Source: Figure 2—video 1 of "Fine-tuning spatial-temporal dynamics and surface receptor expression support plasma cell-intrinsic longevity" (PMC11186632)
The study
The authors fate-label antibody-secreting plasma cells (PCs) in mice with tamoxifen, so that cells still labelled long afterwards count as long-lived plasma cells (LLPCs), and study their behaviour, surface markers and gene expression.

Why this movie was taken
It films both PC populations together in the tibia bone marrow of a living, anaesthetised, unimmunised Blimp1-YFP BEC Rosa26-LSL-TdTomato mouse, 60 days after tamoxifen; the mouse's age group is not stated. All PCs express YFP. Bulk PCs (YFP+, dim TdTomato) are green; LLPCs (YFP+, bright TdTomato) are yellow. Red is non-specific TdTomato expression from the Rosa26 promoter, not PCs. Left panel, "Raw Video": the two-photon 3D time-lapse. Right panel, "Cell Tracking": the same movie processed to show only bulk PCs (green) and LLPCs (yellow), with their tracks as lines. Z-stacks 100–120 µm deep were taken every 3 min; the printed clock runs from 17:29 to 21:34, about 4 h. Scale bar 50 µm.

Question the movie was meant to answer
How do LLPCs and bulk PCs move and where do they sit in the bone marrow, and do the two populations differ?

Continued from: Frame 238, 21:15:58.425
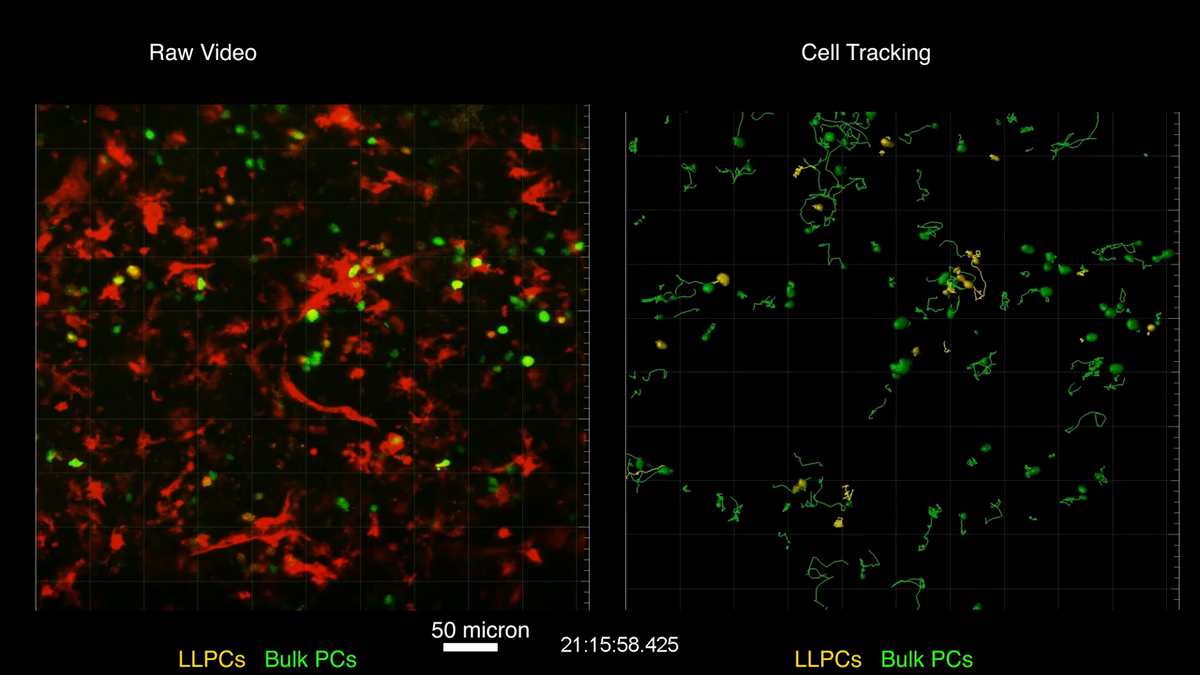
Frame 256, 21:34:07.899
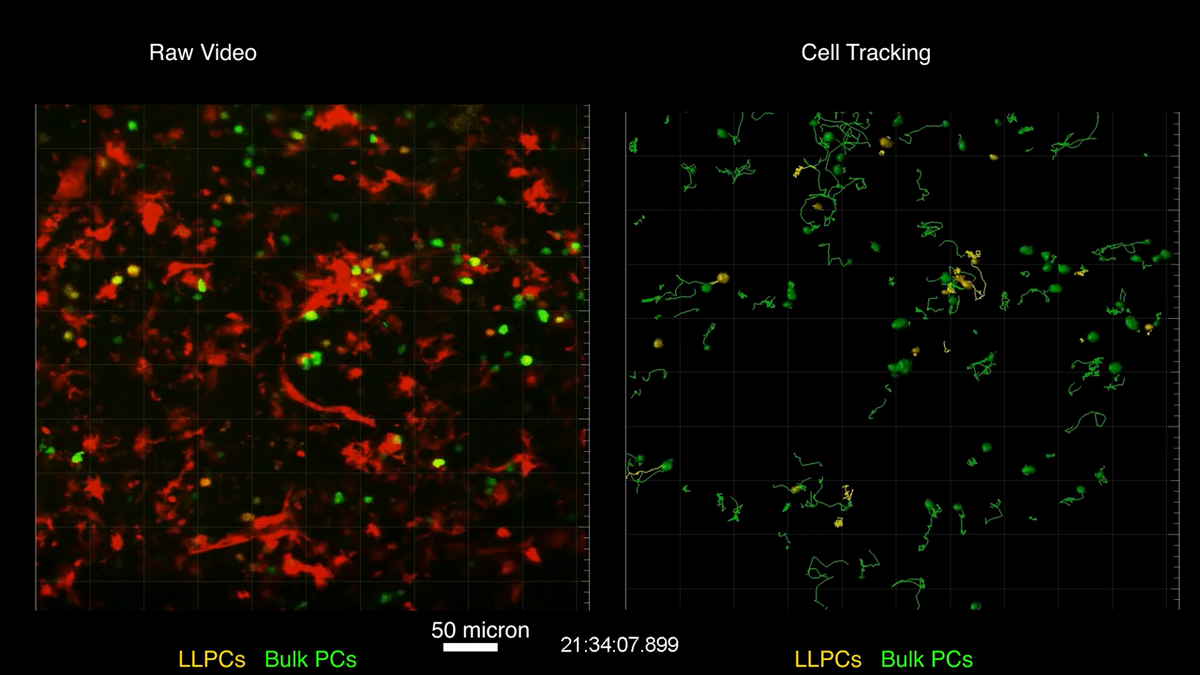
Migration stays intermittent to the end. The bulk cell that had crawled inward from the side edge slows to almost nothing and becomes more compact, so entering the apparent passage did not commit it to sustained travel. Meanwhile, a bulk cell near the upper marrow edge creeps roughly 15–20 µm in 18 minutes, about 1 µm/min.

The LLPC pair, the LLPC within the loop and the bulk group inside the curve all still hold. Beside the TdTomato-positive structure, a bright YFP-positive cell flattens without leaving, so retention continues to coexist with an active cytoskeleton.

Over four hours, both populations share the same marrow, and both include movers and anchored cells. Most LLPCs kept to small areas, while bulk cells made most of the long excursions, probably because stronger adhesion or niche signals hold LLPCs. But bulk cells are more numerous, so more visible excursions are expected; speed and displacement per cell, across several mice, must decide whether LLPCs truly move less.

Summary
Blimp1-YFP marks all plasma cells, and bright TdTomato marks those labelled about 60 days earlier. In other work, stromal CXCL12, adhesion receptors and survival factors such as APRIL localise and sustain plasma cells in marrow [PMC7726109]; none is visible here. At 17:29 bulk cells outnumber LLPCs and mingle with them. By 17:44 a few cells migrate while neighbours stay put. A bulk cell crawls about 30 µm at roughly 2 µm/min, then makes no net progress by 18:17, and an LLPC starts creeping. From 18:47 to 19:42 bulk cells make short bouts, meeting beside an LLPC, curving around it and backtracking; the creeping LLPC apparently leaves the field by 19:18, and another crosses the TdTomato-positive structure and settles beyond it. Until 21:00 bulk cells still enter, reverse and disappear at edges or in depth; one leaves a TdTomato-positive body and runs 40 µm in 9 minutes (20:27–20:36). At 21:34 an LLPC pair, the ringed LLPC and a bulk group inside the curved structure remain in place. The marrow permits migration yet retains many cells, probably through local adhesion and niche signals.

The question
The movie answers this partly. Both populations include stationary and migrating cells, moving in stop-and-go bouts. Another tibia study likewise found a slow majority of plasma cells (about 0.2 µm/min) and a faster minority (about 1 µm/min) [PMC11466647]. Here most LLPCs drift only a few micrometres in four hours, but two travelled about 35 µm each (by 19:18 and by 19:33). By 21:34 roughly a tenth of LLPC tracks and a third of bulk tracks span more than 25 µm; with some 18 LLPC tracks, some broken, merged or reclassified, that difference could be chance. LLPCs and bulk cells share the same regions from 17:29 onward. Several LLPCs lie beside the curved TdTomato-positive structure, but so do bulk cells, so no exclusive LLPC site is evident. This is one field in one mouse; lower LLPC motility is suggested, not established.

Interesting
1. Bulk cells inside the curve, with one LLPC against them, change shape without dispersing for four hours (17:29–21:34). They may occupy a retention niche, perhaps including LLPC precursors. The holding is fairly certain, the cause is not. Label vessels and CXCL12-producing stroma, block CXCR4 or integrins, and follow these cells over days.

2. A bulk cell stretches along a large TdTomato-positive body (from about 19:33), is probably the one on its opposite flank by 20:15, then leaves fast. Another overlaps a small LLPC (19:27–19:39), after which TdTomato but almost no YFP remains there. The body may be a niche cell that plasma cells visit; the lost YFP may mean a TdTomato-only cell took the LLPC's place. Confidence is low. Label megakaryocytes and macrophages and image faster in three dimensions.

3. The two classes overlap in displayed TdTomato relative to YFP. A stationary cell in the lower marrow (17:29–21:34) is tracked as bulk at a ratio of about 0.6–0.8, like the LLPC that crossed the structure had before setting off, and one member of the LLPC pair ends tracked as bulk. Threshold effects or overlap with TdTomato-only cells could blur the comparison; confidence is moderate. Measure TdTomato per cell in three dimensions, use no-tamoxifen controls and test whether motility varies with signal.

